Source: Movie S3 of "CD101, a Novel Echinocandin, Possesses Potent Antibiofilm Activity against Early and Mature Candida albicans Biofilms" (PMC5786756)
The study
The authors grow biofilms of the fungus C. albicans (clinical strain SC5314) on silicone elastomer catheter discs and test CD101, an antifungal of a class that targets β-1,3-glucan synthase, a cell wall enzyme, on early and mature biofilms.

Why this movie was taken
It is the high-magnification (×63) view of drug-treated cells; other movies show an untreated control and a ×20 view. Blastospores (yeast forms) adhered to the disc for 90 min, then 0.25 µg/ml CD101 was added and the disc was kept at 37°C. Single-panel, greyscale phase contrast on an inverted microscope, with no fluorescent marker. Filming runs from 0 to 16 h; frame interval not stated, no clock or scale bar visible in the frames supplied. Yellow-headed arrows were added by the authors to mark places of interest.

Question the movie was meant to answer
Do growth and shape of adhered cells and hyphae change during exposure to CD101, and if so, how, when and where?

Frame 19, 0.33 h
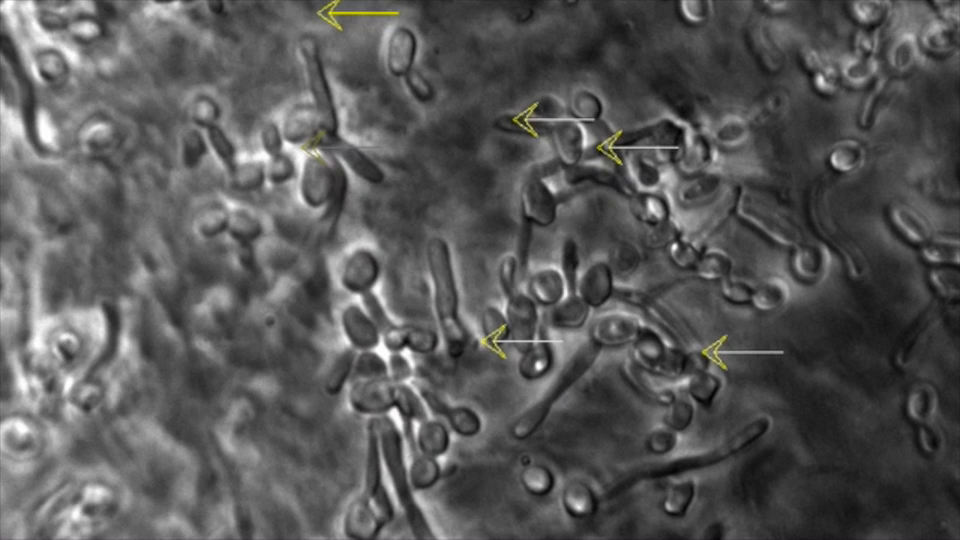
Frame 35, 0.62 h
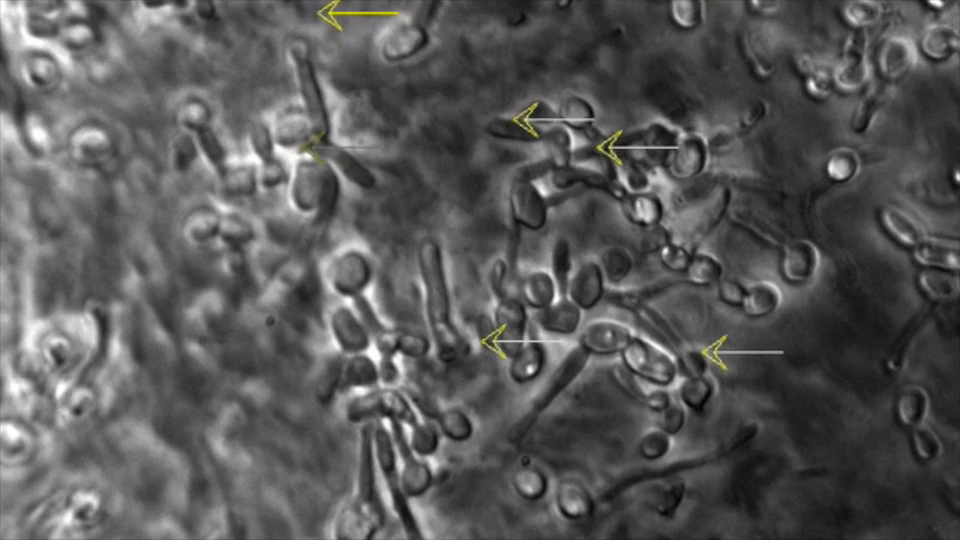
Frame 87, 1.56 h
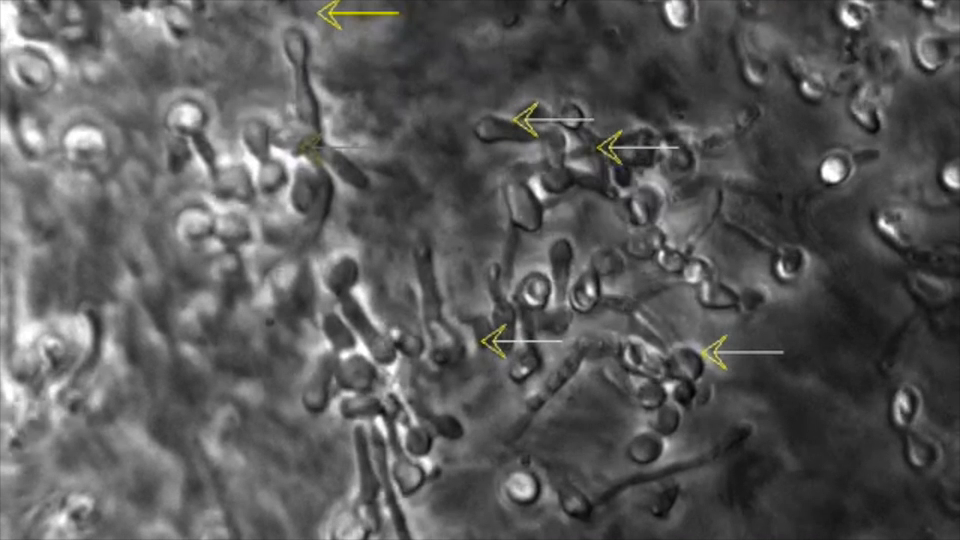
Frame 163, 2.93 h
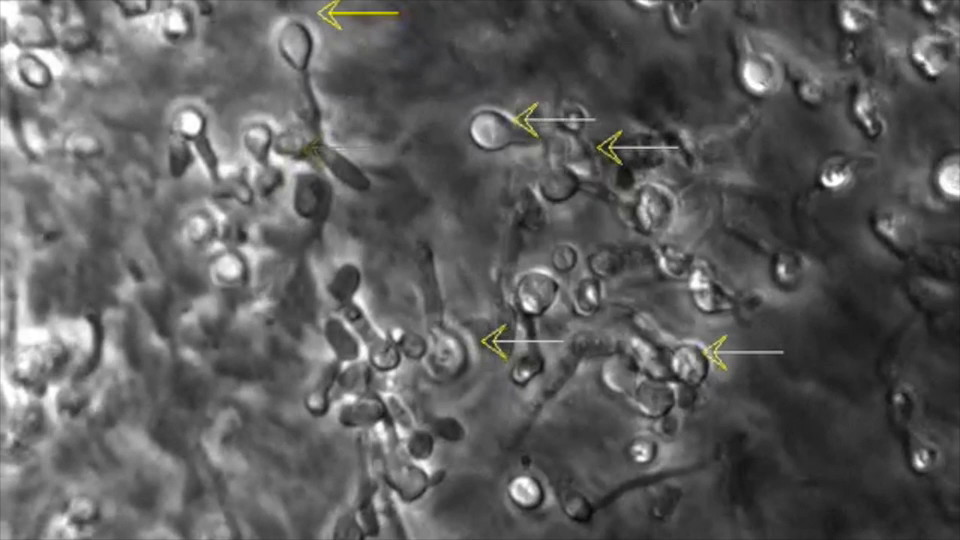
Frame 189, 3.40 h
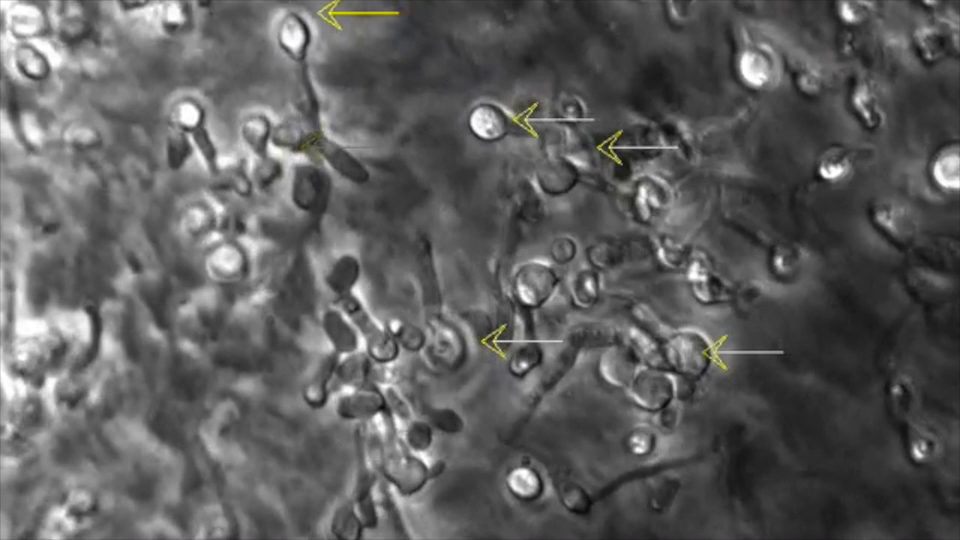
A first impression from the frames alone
One cell of a joined pair collapses while its partner rounds up, brightens or swells. The frames show linked compartments with opposite fates. The lower bud enlarges from about 1.4 h. Between 2.28 and 2.73 h the cell joined above it shrinks to a dark remnant, while the bud becomes a bright sphere that keeps widening to about 3.4-3.9 h. In the cell just above, the plump base compartment crumples between 1.56 and 1.83 h, while the bulb at the other end of its stalk brightens and keeps its shape to 16 h. The notes describe a similar order at the lower central arrow, where the tube fails before its base balloons. Septal pores or bud necks probably seal when one side loses pressure, so the partner stays pressurised. Contents or wall-building vesicles might also be redirected into the survivor. With so few pairs, chance remains possible.

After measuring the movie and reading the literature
Joined yeast cells fail one at a time
Under a drug that weakens the fungal cell wall, three joined pairs of cells each lost one partner while the other kept its shape, and the remaining partner had already begun to swell or brighten before the loss.

The tests that would settle the first reader's idea, a cytoplasmic marker, a viability dye and a census of pairs, cannot be run on this movie. What can be tested mostly goes against it.

The drug blocks synthesis of a wall sugar, so cells swell and some collapse. The first reader proposed that when one of two joined cells fails, its partner responds by rounding, brightening or swelling. I followed three pairs: the two named and one beside them.

Unequal fates are seen in 3 of 3. The cell above the small bud is intact at 2.46 h and gone in the next distinct image at 2.64 h, while the bud keeps its shape. The stalked bulb keeps its shape after its base crumples between 1.56 and 1.70 h, a timing read by eye. The third base swells and collapses at 2.03 h while its bulb remains.

A response timed to the collapse is seen in 1 of 3. The bud's largest brightness jump, of 23 intervals, falls exactly when its neighbour disappears, and it remains when measured against distant background. The other two partners do not change notably in that interval. Pooling gives p = 0.046, but 0.70 without the first pair.

Faster swelling after the loss is clear in 0 of 3. The bud had been enlarging for about an hour; its rim moved 4.8 px/h before and 1.0 px/h after. The stalked bulb's edge stopped advancing. Against this reading, a second edge measure shows no slowing of the bud with two of three centres, and the third bulb's edge may step outward across the collapse; both are noisy. Two bulbs with no collapsing neighbour in view also swelled and brightened.

The simplest account is that joined compartments fail at different times behind some barrier. The barrier, lysis of the lost cells and survival of the others are inferred. In the first pair, transfer of contents, a tilt of the bud or a changed phase halo remain possible.

Movie S2 offers one similar case by eye; S4 could not be scored. The source text, Figs 2, 5 and 6 and the movie legends describe bulging and bursting but no partner fates. The nearest paper opened, PMC12884456, films heterogeneous compartment lysis under caspofungin, and PMC11069582 describes plugged septa containing it in Aspergillus. This is a small further example of a known behaviour.

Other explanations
1. Contents pushed from the failing cell into its partner before the neck closes. For: 1 of 3 pairs brightens in the collapse interval. Against: no brightening in that interval in 2 of 3; pair-1 right rim moves only 244.2 to 244.8 px. A denser or deeper bud of similar outline is not excluded. About 12%.
2. Optical or mechanical change in the partner: lost phase halo, tilt or lift of the bud. For: pair 1 changes mainly in brightness, with a shifted outer ring at frames 147-155. Against: the jump persists, remains against distant background, and the other joined cell changes by only 2.5. About 18%; can coexist with the main account.
3. Wall material or turgor redirected so the survivor swells faster. Against: no clear acceleration in 3 of 3 pairs. For: one pair-1 edge measure gives an unchanged rate and pair 3 has a possible step. About 3%.
4. Pure focus or frame artefact for the collapses. Against: collapsed shapes persist after focus returns. About 2%.

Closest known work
Nearest: PMC12884456 (opened in passages), live imaging of C. albicans and A. fumigatus hyphae in caspofungin. Same: compartments of one A. fumigatus hypha lyse at different times while others grow on; C. albicans tips lyse, then whole hyphae. Differs: hyphae with a cytosolic reporter; C. albicans lysis begins at about 4 h; no yeast mother-bud pairs in passages read.
PMC11069582 (opened in passages): states that echinocandin lysis in A. fumigatus is contained by plugged septal pores. Same principle, different organism and structure.
PMC2271054 (opened in passages): C. albicans raises chitin and can build salvage septa under echinocandin; a possible barrier, no pair time-lapse in passages read.
PMC8706178 (opened in passages): fission yeast septation and lysis under echinocandins by time-lapse; no partner timing in passages read.
PMC5519613 and PMC11482207: search openings only, A. niger compartments after dissection and swollen C. albicans compartments in macrophages.
Left as new: only the example of timed unequal fates in a few joined C. albicans cells under CD101.

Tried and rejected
Automatic circle fitting locked onto bright interiors, so rays and fixed discs were used. Patch correlation gave its lowest value for pair 3 at its collapse, but for pair 1 the collapse (0.89) ranked third behind frames 61 and 113, and pair 2 was missed; it is weak as a detector, and the controls also had low values (0.79-0.86) at jumps. The apparent +9 rise in pair 1's left neighbour was mostly a background effect. A sharp-edge radius disagreed with the dark-rim radius in pair 1 and was unstable in pair 3; the dark-rim fit hit its limit in pair 2. The shuffle p = 0.046 depends on one pair picked for being striking. The lower central arrow was viewed but not timed.

